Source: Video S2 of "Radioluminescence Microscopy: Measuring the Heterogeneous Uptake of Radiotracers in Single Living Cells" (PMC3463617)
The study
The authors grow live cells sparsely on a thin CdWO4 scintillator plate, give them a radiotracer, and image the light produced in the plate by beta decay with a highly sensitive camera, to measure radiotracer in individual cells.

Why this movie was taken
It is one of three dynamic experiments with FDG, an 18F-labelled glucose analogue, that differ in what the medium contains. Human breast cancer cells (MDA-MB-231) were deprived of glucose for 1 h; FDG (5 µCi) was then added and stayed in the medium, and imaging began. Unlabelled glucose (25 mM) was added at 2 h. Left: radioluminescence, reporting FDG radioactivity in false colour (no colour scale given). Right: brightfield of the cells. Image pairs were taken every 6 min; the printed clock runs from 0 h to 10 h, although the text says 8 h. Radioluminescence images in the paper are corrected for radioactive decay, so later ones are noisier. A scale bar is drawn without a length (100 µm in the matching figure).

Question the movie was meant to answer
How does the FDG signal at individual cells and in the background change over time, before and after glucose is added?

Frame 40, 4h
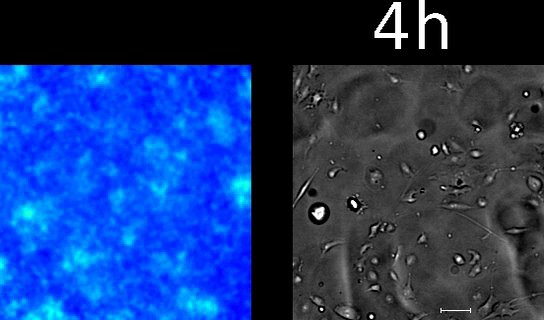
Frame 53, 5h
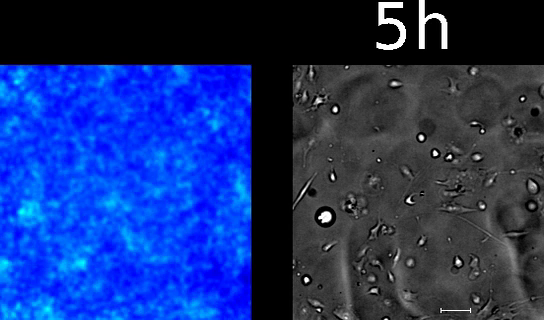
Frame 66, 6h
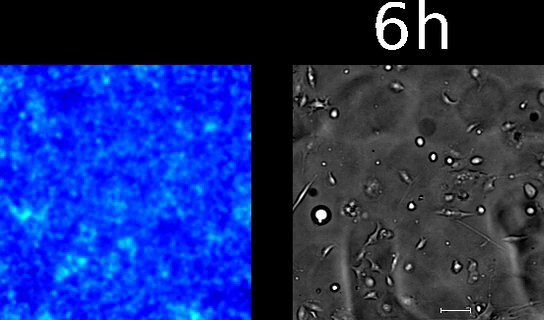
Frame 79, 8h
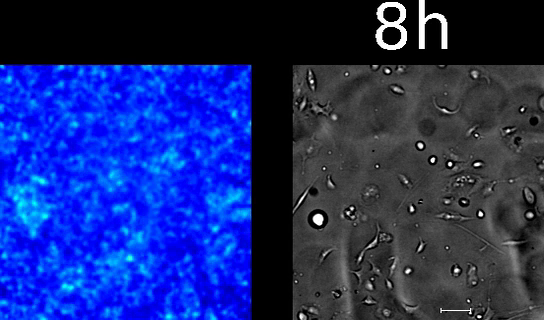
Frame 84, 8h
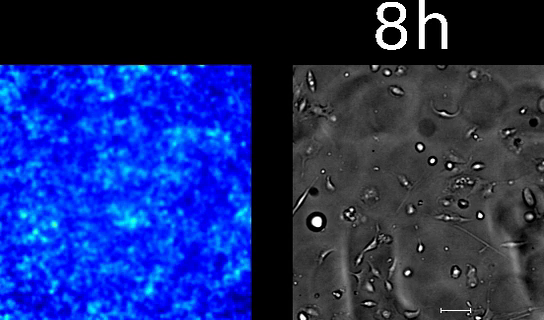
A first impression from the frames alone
One rounded cell keeps its FDG for hours while its neighbours empty. Seen: the focus drops to about half as the cell rounds, then holds to about 8 h, centred on the cell, while the average contrast of other foci falls to about a fifth. Established: lasting retention needs a phosphorylated or otherwise trapped product behind an intact membrane. Inference: rounding partly lifts the cell off the scintillator, so the real content could be even closer to its peak than the signal suggests. Low dephosphorylation, conversion to later phosphorylated products, or a long mitotic arrest that changes ER and transporter traffic could all slow efflux. The link between a rounded state and tracer retention is the most unusual single-cell behaviour here.

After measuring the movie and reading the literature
One large cell keeps half its tracer
After glucose was added, one large breast cancer cell that had balled up kept about half of its radioactive sugar signal until about eight hours while most bright spots nearby faded, but whether its round shape has anything to do with it cannot be settled from these movies.

What cannot be tested comes first. The movies carry no marker of chromatin, death, membrane integrity or FDG products, and only three tracer-loaded cells in this one are seen to round. Why this cell keeps its signal is therefore inference.

The retention itself is seen, in one cell of one movie. Cells took up FDG for two hours, glucose was added, and most foci faded. The large left cell balls up between frames 27 and 28 and stays round for about seven hours. Its contrast falls from about 0.18 to 0.10, then holds near 0.09 to frame 81. The focus is centred on the cell, no other grid position of 3,306 matches it, and the blebbing neighbour has no signal. It keeps 0.56 of its pre-rounding level, while 0 of 12 other strong foci keep 0.30. After frame 82 the signal sinks towards noise.

That contrast with neighbours is overstated by fixed positions. A second cell, near (48,42), keeps 0.64 when tracked, with a large error, and a search around one other focus gives 0.49-0.61, possibly by spill-over. This cell has the largest residue but may not be alone.

Rounding as the cause is weakly supported at best. At rounding the cell loses what other foci lose, 0.55 against 0.55, and separates from them about two hours later. The second retaining cell held its signal while still spread. A third loaded cell rounded, blebbed and lost its focus. On the other side, both loaded cells that rounded and stayed intact kept more than half, and my earlier control of seven bright objects failed: traced back, it held only two round cells besides (48,42), both low in uptake from the start. An isolated round cell in Video S1 keeps gaining, but there FDG stays and no glucose is added.

A lasting residue is ordinary in this system. In the washout movie, after the fast phase, 9 of 15 compact cells keep at least half over the next four hours, though only 2 of 15 do so from the start and the display floor makes this rough. The paper models a fast loss of free FDG and a slow dephosphorylation, and this cell's rate of about 0.0009 per minute fits the plotted slow rates. Figure 3E contains one high trace that keeps about half; it may be this cell. Continued uptake from the medium may also help.

The nearest paper is the source itself. What remains new is one cell's shape history set beside its tracer curve; no published single-cell report of the kind was found in seven searches.

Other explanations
1. Rounding or arrest slows efflux: about 15%. For: of three loaded cells seen to round, two stay intact for hours and both keep over half (this cell; (48,42), 0.64 with large error), and the third blebs and loses its signal; an isolated round S1 cell keeps gaining; FDG uptake is higher in G2/M (uptake not efflux). Against: this cell shows no change in loss at rounding and separates two hours later; (48,42) was already holding its signal while spread (0.082 at f28-36), and rounded only near f51; in S1 a flat granular cell also persists. My earlier control of seven bright objects fails: traced back, only three are cells that are round; two of these began with low uptake and the third is the retainer (48,42).

2. Neighbours die or move, making this cell stand out: contributes, about 50% (not exclusive). The cell at (57,226) rounds at f36, blebs by f42 and loses its focus. Tracking raises (48,42) from 0.25 to 0.64.

3. Continued uptake from FDG still in the medium balances loss: about 15%, cannot be excluded.

4. Light leak, afterglow or static offset: about 3%. Two other bright round cells read 0.002 and -0.001; methods report shutter closed, dark subtraction and no significant afterglow.

5. Noise or blebbing neighbour: below 2% to f81.

6. Lift-off hides content: no extra drop found within about 13%; a modest effect cannot be excluded.

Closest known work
Nearest: PMC3463617 (opened), the source: slow trapped component and cell-to-cell spread of efflux rates. What is left as new: one cell whose brightfield history (rounding, then 7 h round) is matched to a high residue in the glucose-chase experiment; no cause.
PMC7340323 (opened at passages): FDG in single MDA-MB-231 cells, 3-4 fold uptake spread, efflux over 21 min; no link to shape in the passages read.
PMC5819797 (opened at passages): single-cell FDG rate constants, slow dephosphorylation; other cell types.
PMC6450840 (opened at passages): FDG uptake highest in S to G2/M in HeLa S3; uptake, not retention.
PMC2527810 (opened at passages): MDA-MB-231 with doxorubicin or paclitaxel, FDG uptake raised; bulk, drug-treated.
PMC10585399 (opened at passages): FDG metabolites beyond FDG-6-phosphate; bulk.
PMC8467898, PMC11245458 (openings only): FDG metabolism and ER; bulk.
Seven searches gave no single-cell report of retention in rounded cells; titles and abstracts only.

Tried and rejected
Rejected as explanations: blebbing-neighbour spill and field noise to f81; light leak; a special signal drop at rounding.
Rejected as evidence: the seven-object brightfield control, which on tracing back included a shadow, the scale bar and spread cells; and my first reading of S3 as rounded cells emptying, which mixed in the fast phase and used peaks that jumped between cells. Automatic tracks in a check were not checked by eye.
Inconclusive: match to the top trace of Fig 3E.

